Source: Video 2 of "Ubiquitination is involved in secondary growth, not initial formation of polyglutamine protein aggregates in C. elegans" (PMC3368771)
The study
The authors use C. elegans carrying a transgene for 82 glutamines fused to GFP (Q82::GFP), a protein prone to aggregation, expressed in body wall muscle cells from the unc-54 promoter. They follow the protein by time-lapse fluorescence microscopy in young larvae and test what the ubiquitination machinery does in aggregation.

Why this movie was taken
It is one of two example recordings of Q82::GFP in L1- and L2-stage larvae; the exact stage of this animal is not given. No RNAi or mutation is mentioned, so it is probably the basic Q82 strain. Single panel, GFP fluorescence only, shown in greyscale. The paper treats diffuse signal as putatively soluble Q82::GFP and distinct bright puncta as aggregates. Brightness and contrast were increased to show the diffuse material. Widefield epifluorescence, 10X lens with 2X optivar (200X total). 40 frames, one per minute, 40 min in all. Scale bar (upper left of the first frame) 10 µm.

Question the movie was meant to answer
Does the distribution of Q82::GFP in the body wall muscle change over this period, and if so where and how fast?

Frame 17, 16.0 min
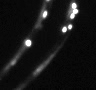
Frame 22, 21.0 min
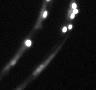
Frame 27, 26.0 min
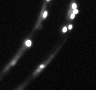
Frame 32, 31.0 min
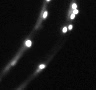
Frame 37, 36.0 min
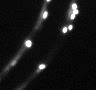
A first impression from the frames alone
A wholly diffuse cell converts abruptly: one aggregate appears and the cell's process empties within minutes. Seen: the swelling stays smooth to about 18 min, a faint edge patch shows by 21 min, a compact punctum by 23-24 min and a saturated core by 26 min. The process fades strongly between about 25 and 31 min, to about a quarter of its earlier level by 36 min (from the notes). Established knowledge: polyglutamine nucleation is rare and elongation fast. Inference: one dominant seed crosses a threshold and then consumes its own cell's pool. Whether stochastic nucleation or a loss of chaperone/ubiquitin protection sets the time is unknown. This is the clearest answer to the movie's question because the onset falls inside the recording.

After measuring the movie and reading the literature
One protein clump empties its muscle cell's pool
In a living worm larva, a muscle stretch filled with a glowing clump-prone protein stays smooth for about 20 minutes, then one visible clump appears and takes up most of that protein within roughly ten minutes, as the source paper already describes.

A stretch of body wall muscle holds diffuse Q82::GFP for about 20 minutes. A patch then appears at the edge of its brightest swelling, is compact by frames 23-24 and saturates by 26-27. Meanwhile the process leading towards older aggregates loses most of its light: midpoint 27.5 min, 10-90% time 10.3 min, measured in unsaturated pixels. It ends at 31-44% of its earlier level, not a quarter.

This is not simply focus or bleaching. Frames do not repeat and background is constant, and neighbouring muscle does not fade then. In frames 24-29 the punctum gains what the rest loses within about 20%. Two measurements fit less well: frames 22-23 show more gain than loss, near noise, and by frame 39 gain is 23% short, probably from clipping.

Pool loss beside a new or growing aggregate was seen at 5 of 5 sites: this one, one in band 1, and four in Video 1 minus the requirement of a single punctum; counted by site the total is six with E1, E2/E2b, E3 and E4. I therefore state it as 6 of 6 sites in 2 movies (where other fields say 5 of 5, read 6 of 6), with one-sided loss at E3 and E4 and two puncta at E2/E2b. Gain and loss were balanced quantitatively in 1 of 6.

What is seen is one visible aggregate growing as its surroundings empty. That the stretch is one cell is inferred. A single seed, a threshold, and stochastic or protective timing are untested; the 3.9% brightening before onset is matched by band 1.

The finding is in the source paper: its text describes it, its legend points to this aggregate, and Figure 1 averages 58 formations.

One detail goes slightly further. Depletion is nearly equal from 3.6 to 12.6 um at frames 23-26 and 28, but a small near-first gradient appears at frames 29-32, similar to a simulation with D near 1 um2/s. So transport along the process alone probably does not set the rate in this one event, yet partial control is open. Three other events show no near-first delay but are blurred by halo; two cannot be read. Slow, gradient-free incorporation was already inferred in yeast, while a HEK-cell study favours diffusion. This is a weak lead, not a result.

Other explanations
1. Preformed aggregate drifting or rotating into focus (about 2%). Against: matched loss along 11 um, sub-pixel drift per axis, steady neighbours. No z-stack exists to close it.
2. Bleaching or focus change fades the process (about 2%). For: continuous mercury-lamp light; several regions lose some light in the first 12 frames. Against: other regions hold steady or rise at 22-32 min.
3. Contraction or flow bunches the swelling without aggregation (about 4%). Against: the punctum forms beside the old peak, saturates and persists. No FRAP was done on this aggregate in this film; the paper says newly formed aggregates do not recover (data not shown).
4. Several sub-resolution seeds merging (about 30%, as a qualifier). Not excluded; the paper says oligomers are below its resolution.
5. Loss of ubiquitin protection sets the time. Not tested by the film. The paper finds no change in formation kinetics in uba-1(ts); that is about growth after alignment, so it does not test onset time.
6. Transport along the process limits growth. For: a mild near-first gradient at frames 29-32, about what a 1D simulation with D near 1 um2/s gives. Against: flat profile at frames 23-26 and 28, where D of 1 predicts a gradient at frame 28; in the simulation D of 0.5 or less cannot supply the observed rate. Partial transport control remains open.

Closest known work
Nearest: PMC3368771 (source, opened). Same event and same reading; left over is only the pool-side measurement (10.3 min loss, mass balance, near-flat profile) in one event.
PMC8368079 (opened): yeast huntingtin inclusions grow linearly in radius over hours, consistent with slow incorporation without a concentration gradient, above a threshold. Same idea as the narrowed claim; differs in organism, time scale and in inferring this from growth rather than the spatial profile.
PMC6322900 (opened): Q72 aggresomes in HEK cells deplete the cytosol over 15 h, modelled as mainly diffusion-driven source-sink. Same sink behaviour; much slower, different proposed limit.
PMC10624427 (opened): stochastic polyQ nucleation in yeast; cites Colby 2006 and Sinnige 2021 (neither opened).
PMC3011017 (opened, passages): soluble mutant huntingtin is mobile, inclusions are not.

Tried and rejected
Strictly uniform depletion: rejected, because frames 29-32 show a small gradient.
Strong transport limitation (D of 0.5 um2/s or less): rejected in a 1D, 16 um, closed-process simulation, which is a simplification.
Local rise before onset: not specific; band 1 rises equally.
Gain preceding loss at frames 22-23 (ratio 1.7-1.8): about 2 noise SD, not claimed.
Punctum kinetics (8.7 min): clipped, so the process was used.
Comparison with the paper's 58 min: measured pool-loss times in the main event and Video 1 were 7.7-16.8 min where regions clearly fell. These are shorter, but the paper measures aggregate gain over 240-min recordings including slow growth, so no contradiction is claimed.
Punctum fits in Video 1 were clipped or poor.

